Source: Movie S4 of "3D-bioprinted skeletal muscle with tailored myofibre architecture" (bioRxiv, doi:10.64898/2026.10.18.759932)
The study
The authors 3D-bioprint skeletal muscle tissues from C2C12 mouse myoblasts in a gelatine/fibrinogen bioink (here with 30% Matrigel, 20 million cells/ml) around PDMS pillars, varying print path and pillar layout, and examine fibre orientation and the response to electrical pulses.

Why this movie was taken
Twelve tissues modelled on superficial face muscles (frontalis, orbicularis, procerus, transverse nasalis, zygomaticus major, risorius) were cultured 14 days in differentiation medium, then glued with fibrin onto a fibrin-coated, 3D-printed clear resin skull in medium. The lower end of the right frontalis (forehead muscle; presumably on the viewer's left, as in the drawing) was detached from the skull. Graphite electrodes in the medium delivered tetanic pulses (4 ms, 1.5 V/mm; 30 Hz is the paper's tetanic frequency). Left panel: an animated drawing of a face, not data. Right panel: smartphone video of the real tissues, with no fluorescent marker; colour is not a readout. Recorded at 24 fps; playback speed and stimulus onset are not stated, and no clock is visible in the frames supplied. Scale bar 2 mm.

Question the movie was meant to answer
How, if at all, does the partly detached frontalis tissue respond to electrical stimulation, and in which direction does any movement occur?

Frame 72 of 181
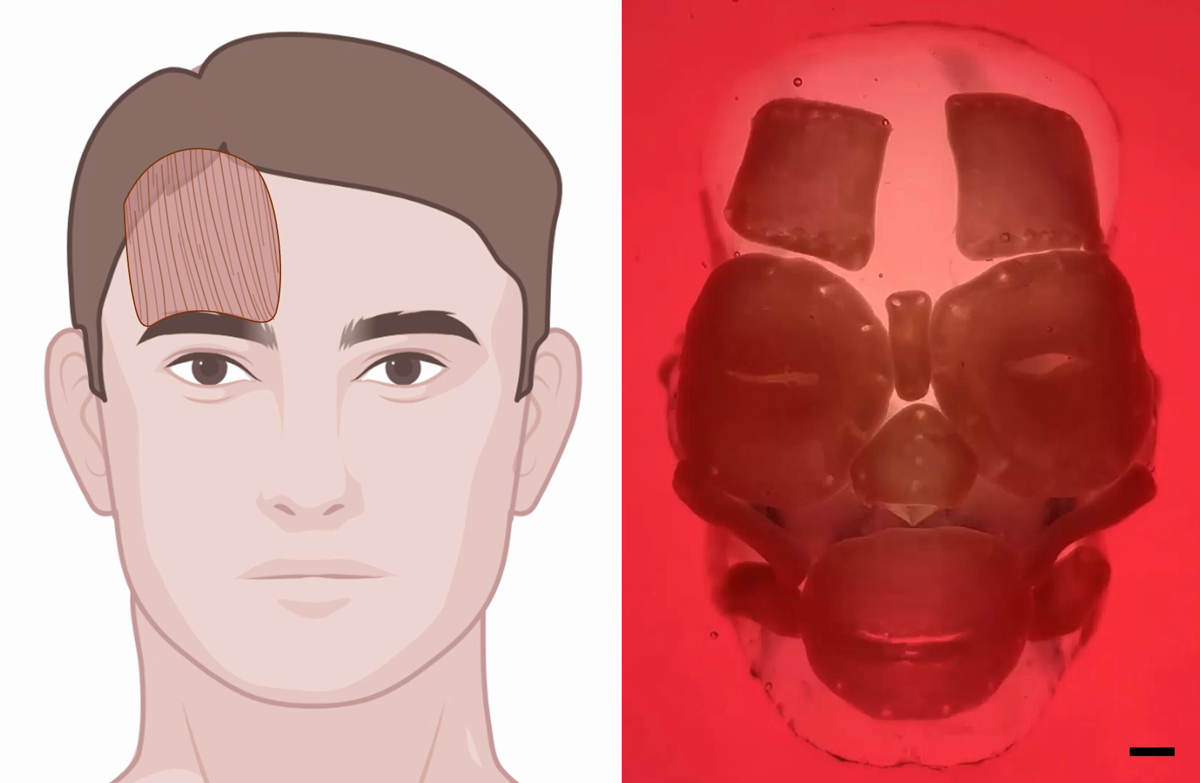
These twelve tissues are engineered skeletal muscle: C2C12 myoblasts that, after 14 days of differentiation, should have fused into multinucleated myotubes aligned by the printed architecture. They have no nerve supply, so the field pulses must depolarise the myotube membranes directly. In skeletal muscle, depolarisation makes the sarcoplasmic reticulum release calcium, which lets myosin pull on actin; at about 30 Hz, calcium is not cleared between pulses, so twitches fuse into a sustained tetanus.

The paired frontalis sheets lie above the ring-like orbicularis oculi, with the procerus between the eyes and the nasal, cheek and mouth muscles below. Rows of small holes along the upper and lower frontalis borders probably mark former pillar sites, and the inward-curving inner margins suggest that cells compacted the matrix between those anchors. Tissues glued at both ends should contract almost isometrically, developing force with little shortening. The right frontalis, with its lower end freed, can convert force into movement, and fibres running from scalp to brow should draw that end upward.

For now its lower border lies just above the right orbicularis oculi, separated by a narrow gap, and the sheet appears extended. That fits rest, but one frame without a stimulus marker cannot exclude ongoing contraction; this position is the reference.

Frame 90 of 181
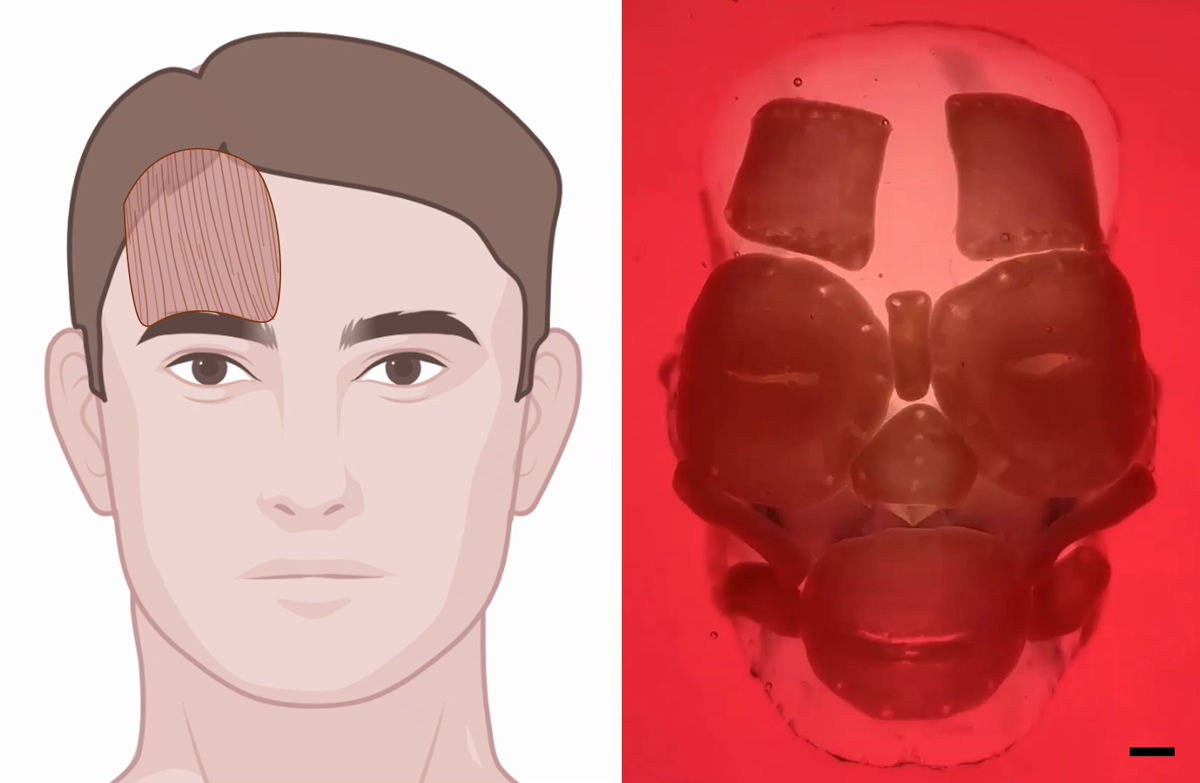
The partly detached frontalis shows no change, but this interval cannot show that it was at rest. Its freed lower border keeps the same gap above the right orbicularis oculi and every neighbouring tissue is equally still, without even the faint flicker expected of live recording. The video is therefore probably holding one image, and the elapsed frames carry no information about contractile state.

The state in that single image still matters as the reference. The simplest reading is resting myotubes, with calcium held in the sarcoplasmic reticulum and few myosin heads bound to actin, before pulses begin or between trains. A fused tetanus already under way would look the same in one image. Live frames are needed to separate the two: with its lower end unglued, this sheet should reveal a change in force as movement, whereas tissues glued at both ends should shorten much less.

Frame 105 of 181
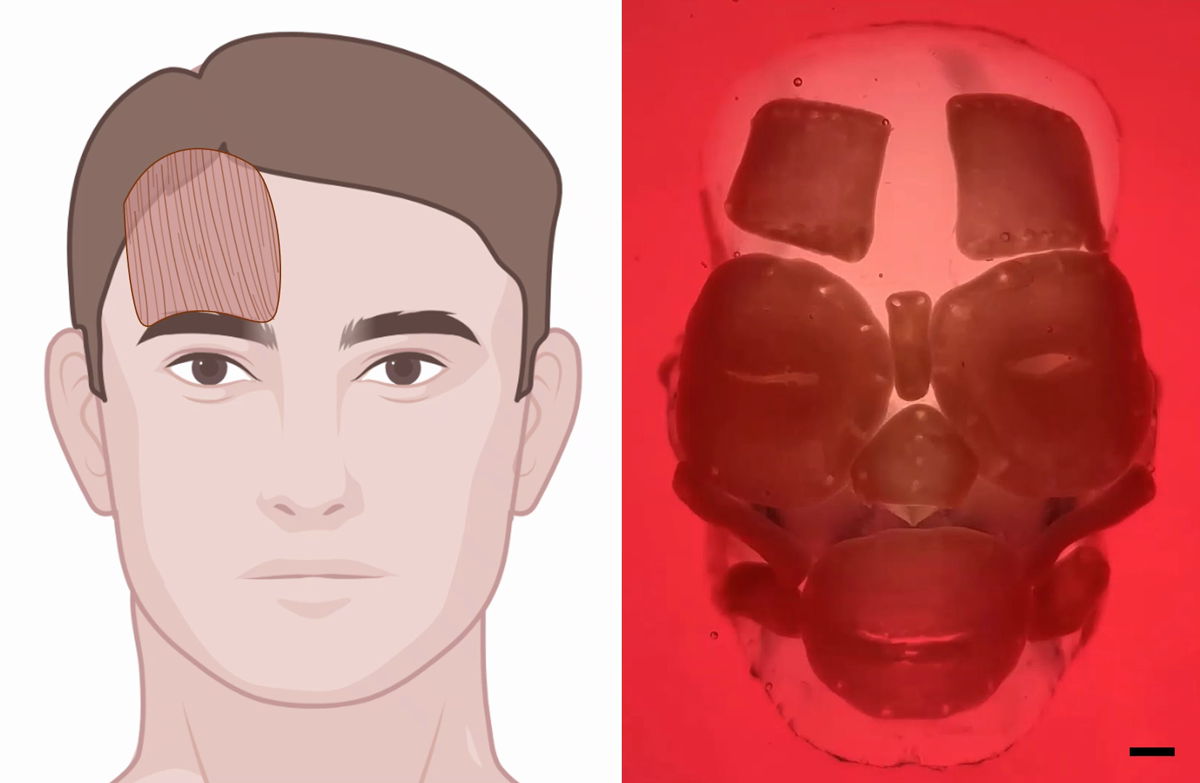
The detached right frontalis has begun to contract: its freed lower border has risen toward the scalp while its glued upper border stayed put, so the sheet shortened rather than drifted. Both free corners rose by about 0.3–0.4 mm (about 6% of the inner side's length), widening the gap above the right orbicularis oculi, so the first pull spans the sheet.

Much of the interval before this is a held image, but a short live stretch shows the sheet still at its original length; it then shortened within the last two frames, under 0.1 s if playback is real time. That abruptness fits pulses exciting many myotubes almost together, with calcium release engaging myosin along scalp-to-brow fibres. The glued left frontalis shortens in the same step, by only about 1%, as its scalp and brow borders draw toward each other. This hints at a field-wide activation that glue mostly converts to tension. Medium flow is less likely, because bubbles stayed in place.

This onset makes rest the better reading of the earlier image, rather than a steady tetanus. Whether this is a twitch or the start of a fused tetanus depends on whether the shortening holds.

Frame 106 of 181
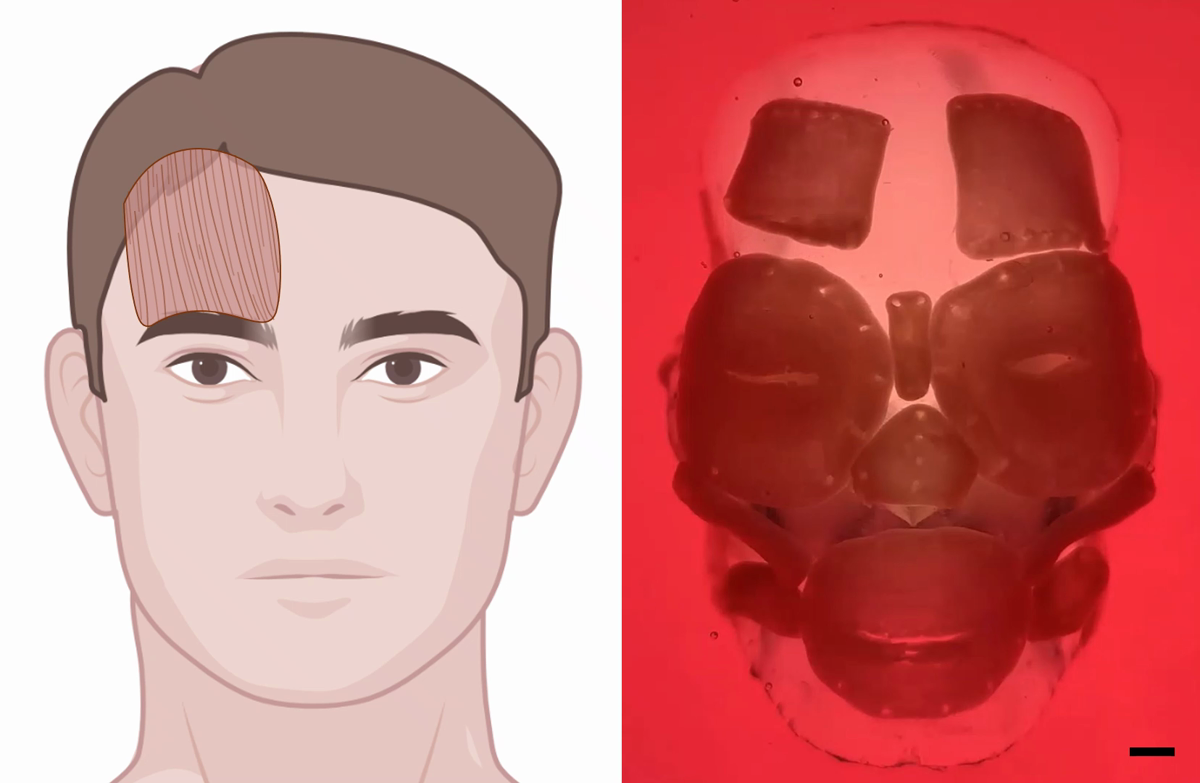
The detached right frontalis is still contracting, and its shortening has sped up. In this single frame its freed inner corner rose about another 0.6 mm, half as much again as the initial rise, bringing total shortening along that side to about 15% of resting length. Probably more crossbridges are now engaged as calcium rises, and the early force may have gone into stretching compliant matrix in series with the myotubes.

The outer corner also rises, but now clearly less, so the pull spans the sheet unevenly. The free border darkens and its row of holes becomes harder to see, perhaps because the unanchored edge is thickening or curling. The scalp border holds as the fixed origin, confirming brow-to-scalp shortening.

The glued left frontalis continues to shorten too, but only to about 1.5%, consistent with anchors that resist and slightly yield; its force is not measured here. At 24 fps real time, about one 30 Hz pulse fits in this interval, so a rising twitch and a building tetanus still look alike.

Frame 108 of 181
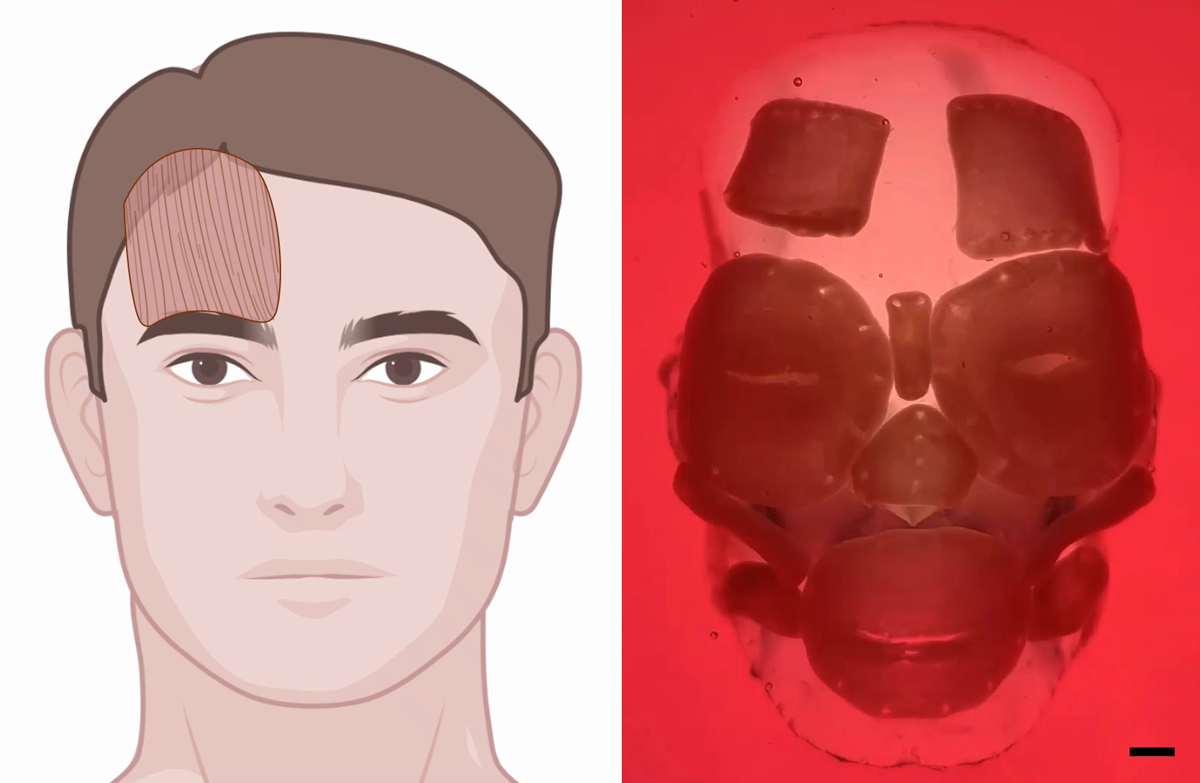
The detached right frontalis is still shortening, but more slowly. Its freed inner corner rises about 0.35 mm in the first frame and 0.25 mm in the second, bringing the total along that side to roughly 1.6 mm, or nearly a quarter of its resting length. The slowing probably means that crossbridge force is nearing balance with the load from compressed fibrin and Matrigel, and that myotubes pull less well as their sarcomeres shorten.

The outer corner also climbs, but less. A broader dark band now runs along the free border, supporting thickening or upward curling of this unanchored edge; curling would make the measured shortening exceed the true shortening of the myotubes.

The glued left frontalis has shortened by about 2%, and the upper end of the procerus is drawn slightly downward, so anchored tissues seem to be activated as well and mostly hold against their glue. Shortening has now built for about four frames without reversing, roughly 0.17 s if real time. A twitch could still be near its peak at this point, so only a hold or a relaxation will separate it from summed pulses building a tetanus.

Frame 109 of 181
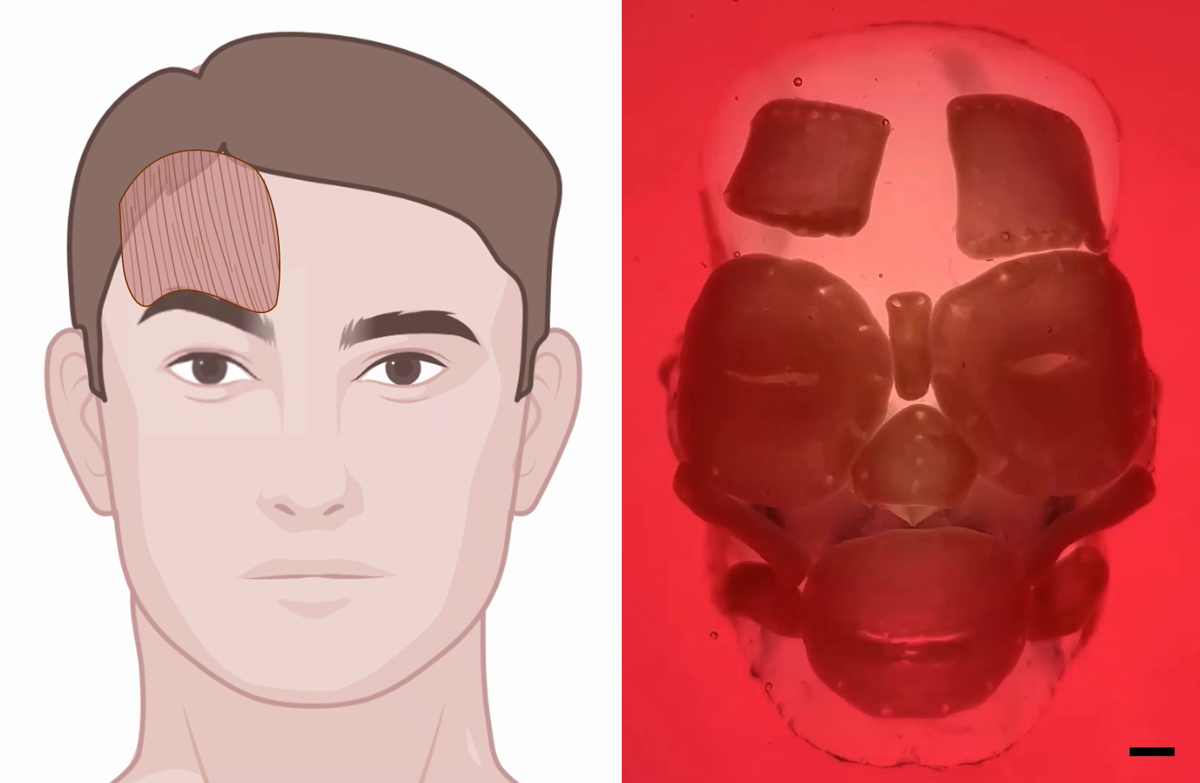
The detached right frontalis gives no new information here, because its image merely repeats the previous frame. The freed border sits exactly where it was, nearly a quarter short of resting length along the inner side, and every other tissue is identical too.

This pause therefore cannot be read as crossbridge force balancing the load, or as the turning point of a twitch. The last real change was a slowing rise, so the myotubes were probably still shortening, with calcium high enough to keep myosin engaged.

The raised brow and shortened muscle in the drawing are animation: they illustrate the expected brow-to-scalp direction but are not evidence of further contraction or of stimulus timing.

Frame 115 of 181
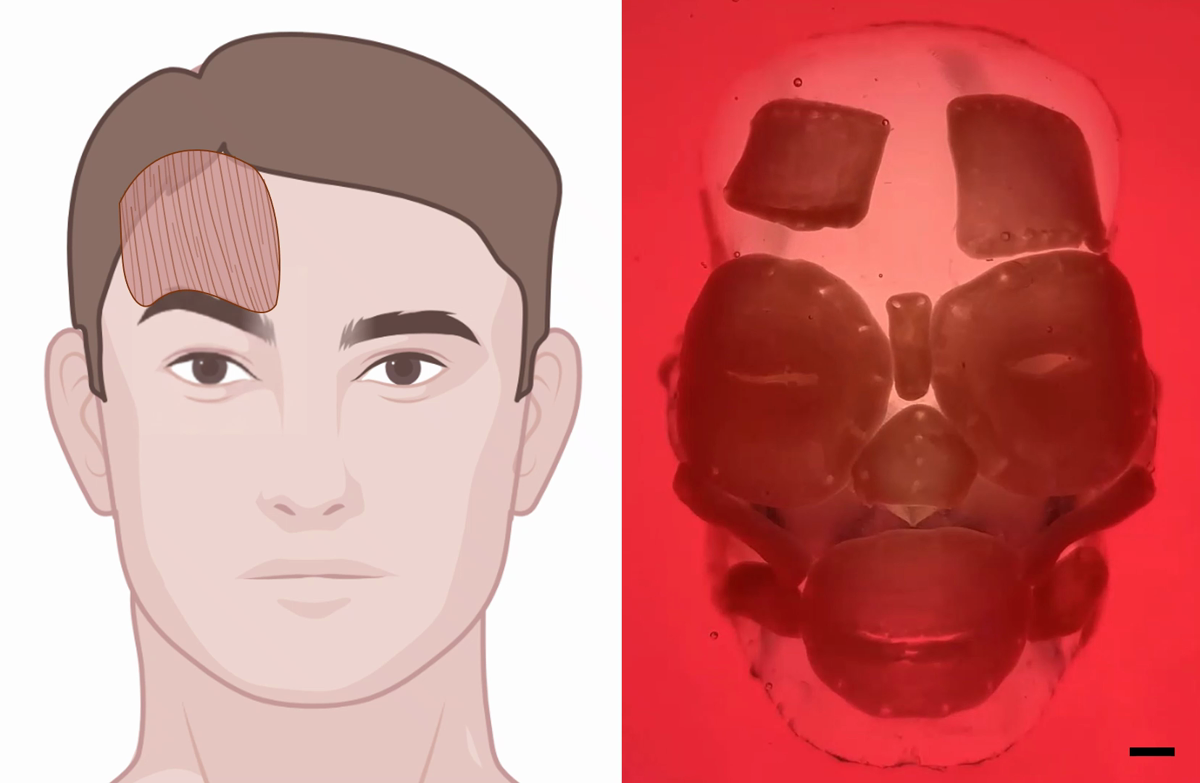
The detached right frontalis keeps shortening with ever smaller steps and approaches a plateau. Its freed inner corner rises about another 0.35 mm, spread over four frames rather than one, bringing the total to nearly 2 mm, or close to 30% of that side; over the last frames it scarcely moves. The outer corner rises by about 0.2 mm.

This tapering approach fits a load that stiffens as the matrix is compressed, with viscous fibrin and Matrigel slowing the last part. At 30 Hz, about seven pulses would fit in the interval if playback is real time, and each would probably release calcium before the last release is cleared, so cycling crossbridges keep pulling. No ripple appears between pulses, but the video samples too slowly to resolve a 30 Hz ripple, so that alone does not prove fusion.

The scalp end stays fixed. The glued left frontalis has shortened by about 3% and the procerus by about 2%, with bubbles nearly still, so the response is shared across the face and strongly limited by anchorage. Relaxation has not begun, so elastic return remains untested.

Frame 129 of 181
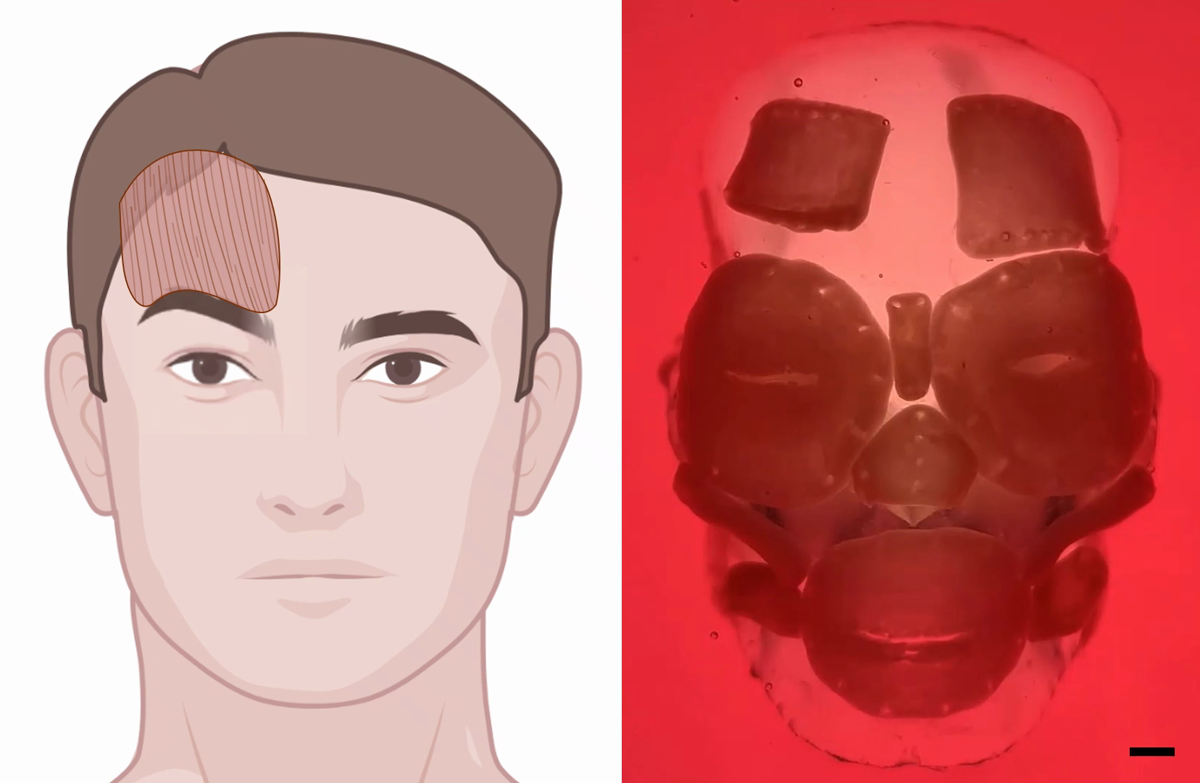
The detached right frontalis stays contracted, but its hold gives a little. Its freed inner corner reaches its highest point, about 2 mm up, just after the interval begins, then sags gradually by about 0.15 mm, while its scalp border remains fixed. The sag is small but steady, whereas the neighbouring orbicularis hardly shifts.

The near-maximal shortening has now lasted about 0.7 s if playback is real time. Single 1 Hz twitches filmed in the same study lose about half their movement within roughly 0.1–0.3 s of the peak, so this strengthens the case for a fused tetanus. In other engineered C2C12 muscle, force was greatest near 35 Hz [PMC9421439], close to the paper's tetanic rate. Calcium release probably keeps pace with sarcoplasmic reticulum uptake, and myosin cycles on ATP to hold the load.

The glued left frontalis and procerus keep their slight shortening without a matching sag. The loss may therefore be early fatigue exposed by the large shortening, or viscous slip or uncurling at the free edge; the movie cannot tell. The dark band along that edge persists. Slowed playback or a contracture outlasting the pulses could also prolong the hold; release will be the more telling test.

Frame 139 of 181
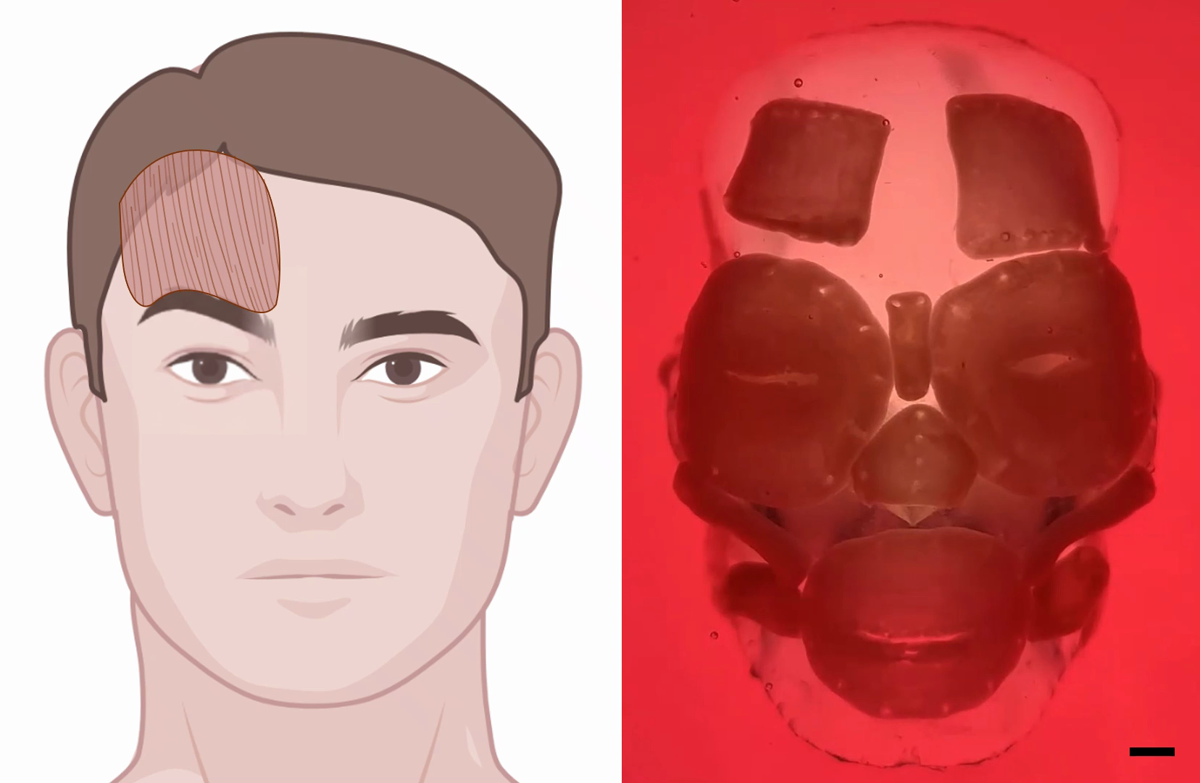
The detached right frontalis has begun to relax. Its slow sag continued for most of the interval, about another 0.1 mm, and then its freed border dropped toward the right orbicularis oculi by nearly 0.6 mm at the inner corner within about three frames (0.13 s if real time). It has now recovered about two-fifths of its peak shortening. The outer corner falls too, while the scalp border stays fixed, so the sheet lengthens along its contraction axis.

This sharp release after roughly 1 s near the plateau fits a pulse train ending: the sarcoplasmic reticulum pumps probably clear calcium, crossbridges detach, and the compressed matrix pushes the myotubes back toward resting length. The preceding sag could be mild fatigue or viscous yielding, but neither readily explains the sudden change in rate, and a lasting contracture should not have let go so quickly.

The glued left frontalis also starts to lengthen and the procerus to return, in step with the freed sheet. That shared timing argues against a slip at one glue site and for activation falling across the whole field, although a pause in stimulation remains possible. The dark band at the free edge persists, consistent with incomplete relaxation.

